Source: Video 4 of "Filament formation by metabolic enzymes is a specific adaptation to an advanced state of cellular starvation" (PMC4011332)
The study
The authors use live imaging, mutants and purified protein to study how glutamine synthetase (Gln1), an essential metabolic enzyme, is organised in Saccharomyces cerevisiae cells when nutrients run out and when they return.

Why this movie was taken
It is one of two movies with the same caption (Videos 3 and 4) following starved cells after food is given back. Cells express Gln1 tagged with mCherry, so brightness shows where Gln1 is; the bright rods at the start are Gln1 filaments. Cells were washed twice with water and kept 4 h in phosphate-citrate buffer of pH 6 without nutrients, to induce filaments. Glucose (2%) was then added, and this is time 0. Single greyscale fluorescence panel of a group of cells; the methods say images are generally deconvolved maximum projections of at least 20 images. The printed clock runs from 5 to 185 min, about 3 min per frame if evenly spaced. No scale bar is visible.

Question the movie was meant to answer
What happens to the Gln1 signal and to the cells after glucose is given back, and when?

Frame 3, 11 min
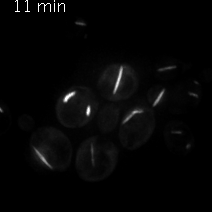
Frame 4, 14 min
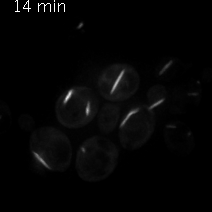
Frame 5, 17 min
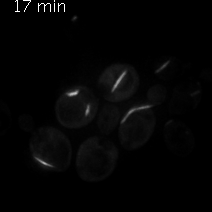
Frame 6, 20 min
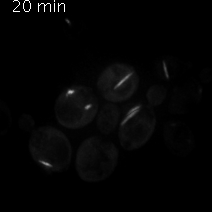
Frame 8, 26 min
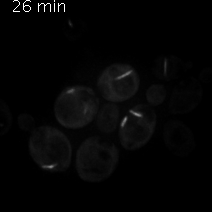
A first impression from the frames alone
A Gln1 rod may pass whole from a small cell into its larger neighbour. Seen: at 14 min the small cell's rod has one end at the contact. At 17 min the small cell is empty and the neighbour's bundle continues into an arm ending at that contact. At 20 min close parallel strands lie inside the larger cell, and they open into a V and then two separate rods by 26 min. Inference: a rod crossed an open bud neck, which would mean that filamentous enzyme can be partitioned between mother and daughter as one object. Projection overlap, or coincident loss in one cell and rearrangement in the other, could look the same.

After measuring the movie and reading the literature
Enzyme rod seems to slide from bud into mother
In one pair of re-fed yeast cells (a single event), a rod of the enzyme glutamine synthetase appears to leave the small cell through its contact with the larger cell and join the rods there, instead of dissolving where it lay.

When starved yeast are given glucose, their glutamine synthetase rods shrink and vanish where they lie. In one pair of touching cells in Video 4, the small cell's rod seems to have gone elsewhere. This is one event. No z-stack, membrane marker or photobleaching is available, so an open neck between the cells is inferred.

For three frames the rod sits in the small cell with its tip beside the contact. At 14 min it is still about 17 px long, but 33-44% of its signal lies outside the small cell's outline, by 3.7-4.4 px. None of 31 control readings protruded: 23 in three well-fitted cells of this movie and 8 in Video 3. These are maximum projections, so a rod wholly inside the bud could not appear outside it. At 17 min the small cell has no rod, and the large cell's bundle has a new arm, about 18 px long, ending at the contact. At 20 min everything is inside the large cell.

Rods this bright did not otherwise vanish within one 3-min step (0 of 28 intervals; largest complete loss 1046 against 3566). The new arm carries 74-78% of the old stub plus the small cell's rod, close to ordinary shrinkage.

Some measurements weaken the case. The small rod had already lost 42% in the previous step. The large cell's 7% gain is not proof, because it also gained 13% in frames 7-8 with no transfer, and 4 of 57 intervals elsewhere gained over 5%. The large cell had two arms from the start, so the later V and two separate rods prove nothing.

The cells look like bud and mother: a faint bridge in frames 6-7, matching diffuse brightness until about 80 min, then a gap while the large cell buds elsewhere.

The main rival is coincidence: the small rod dissolves as an existing arm slides to the contact. It does not explain the protruding tip. I put transfer at about 0.8. The cause of the motion and any benefit are untested.

It was not seen in the four other movies; only one pair in Video 2 was comparable, and its rod stayed.

The passages and figures examined in the source paper report dissolution times, not movement between cells. The nearest opened paper shows whole CTP synthase filaments inherited by one daughter in fission yeast. Passage through a bud neck during recovery is what is left as new, so this is a new case of a known kind.

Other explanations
1. Coincidence: the small rod dissolved in one interval while an arm already in the large cell slid to the contact. For: two arms existed in frames 1-2; the small rod had just lost 42%; faint rods in four other cells disappeared in the same interval; the large cell gained 13% in frames 7-8 without any transfer. Against: 0 of 28 comparable bright intervals end in complete loss; the tip was already outside the bud at 14 min. About 0.13.
2. Projection overlap (rod above or below the neighbour). Against: overhang beyond the bud outline, and no rod over the bud from frame 6. About 0.03.
3. The rod always belonged to the mother and only poked into the bud. Against: in frames 1 and 3 the half-maximum rod lies wholly within the bud outline (frame 2 overhang at most 0.9 px). About 0.03.
4. Drift, splice or display artefact. Against: drift about 0.3 px or less, neighbours and clock continuous. About 0.01.

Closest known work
Nearest opened: PMC4232767 (passages): CTP synthase filaments in fission yeast go whole to one of two daughters (49.4% against 50.6%, n=178), with movement between cell ends mostly blocked by the nucleus. Same: an enzyme filament is partitioned as one object. What is left as new: another enzyme, budding yeast, passage through a bud neck, and emptying of the smaller cell while rods dissolve.
Opened by keyword, nothing on inheritance or neck passage of filaments returned: PMC6221361, PMC8641951, PMC7358136, PMC4920916.
Abstracts only: PMC4117435 and PMC4635334, mother-biased sharing of protein aggregates in budding yeast; these are not reversible enzyme rods. Zhou et al. 2011 on aggregate motility was seen only as a citation.

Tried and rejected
Diffuse-signal rise as proof of where a rod dissolved: no power, because the bottom-middle cell's diffuse level did not rise when its rods vanished. Counting rods afterwards: two arms pre-existed. Rod-signal gain as proof by itself: downgraded, 4 of 57 other intervals and the large cell's frames 7-8 also gained over 5%. First overhang control: invalid, masks merged; replaced by ellipses. Fits for left, bottom-middle and lower-right cells failed (rms 3.9-4.5) and are not counted; the left one gave a single +0.8 px reading. Video 1 bud dimming (43 to 28 while the mother's filament grew) hints at exchange across the neck but has no bleaching control.

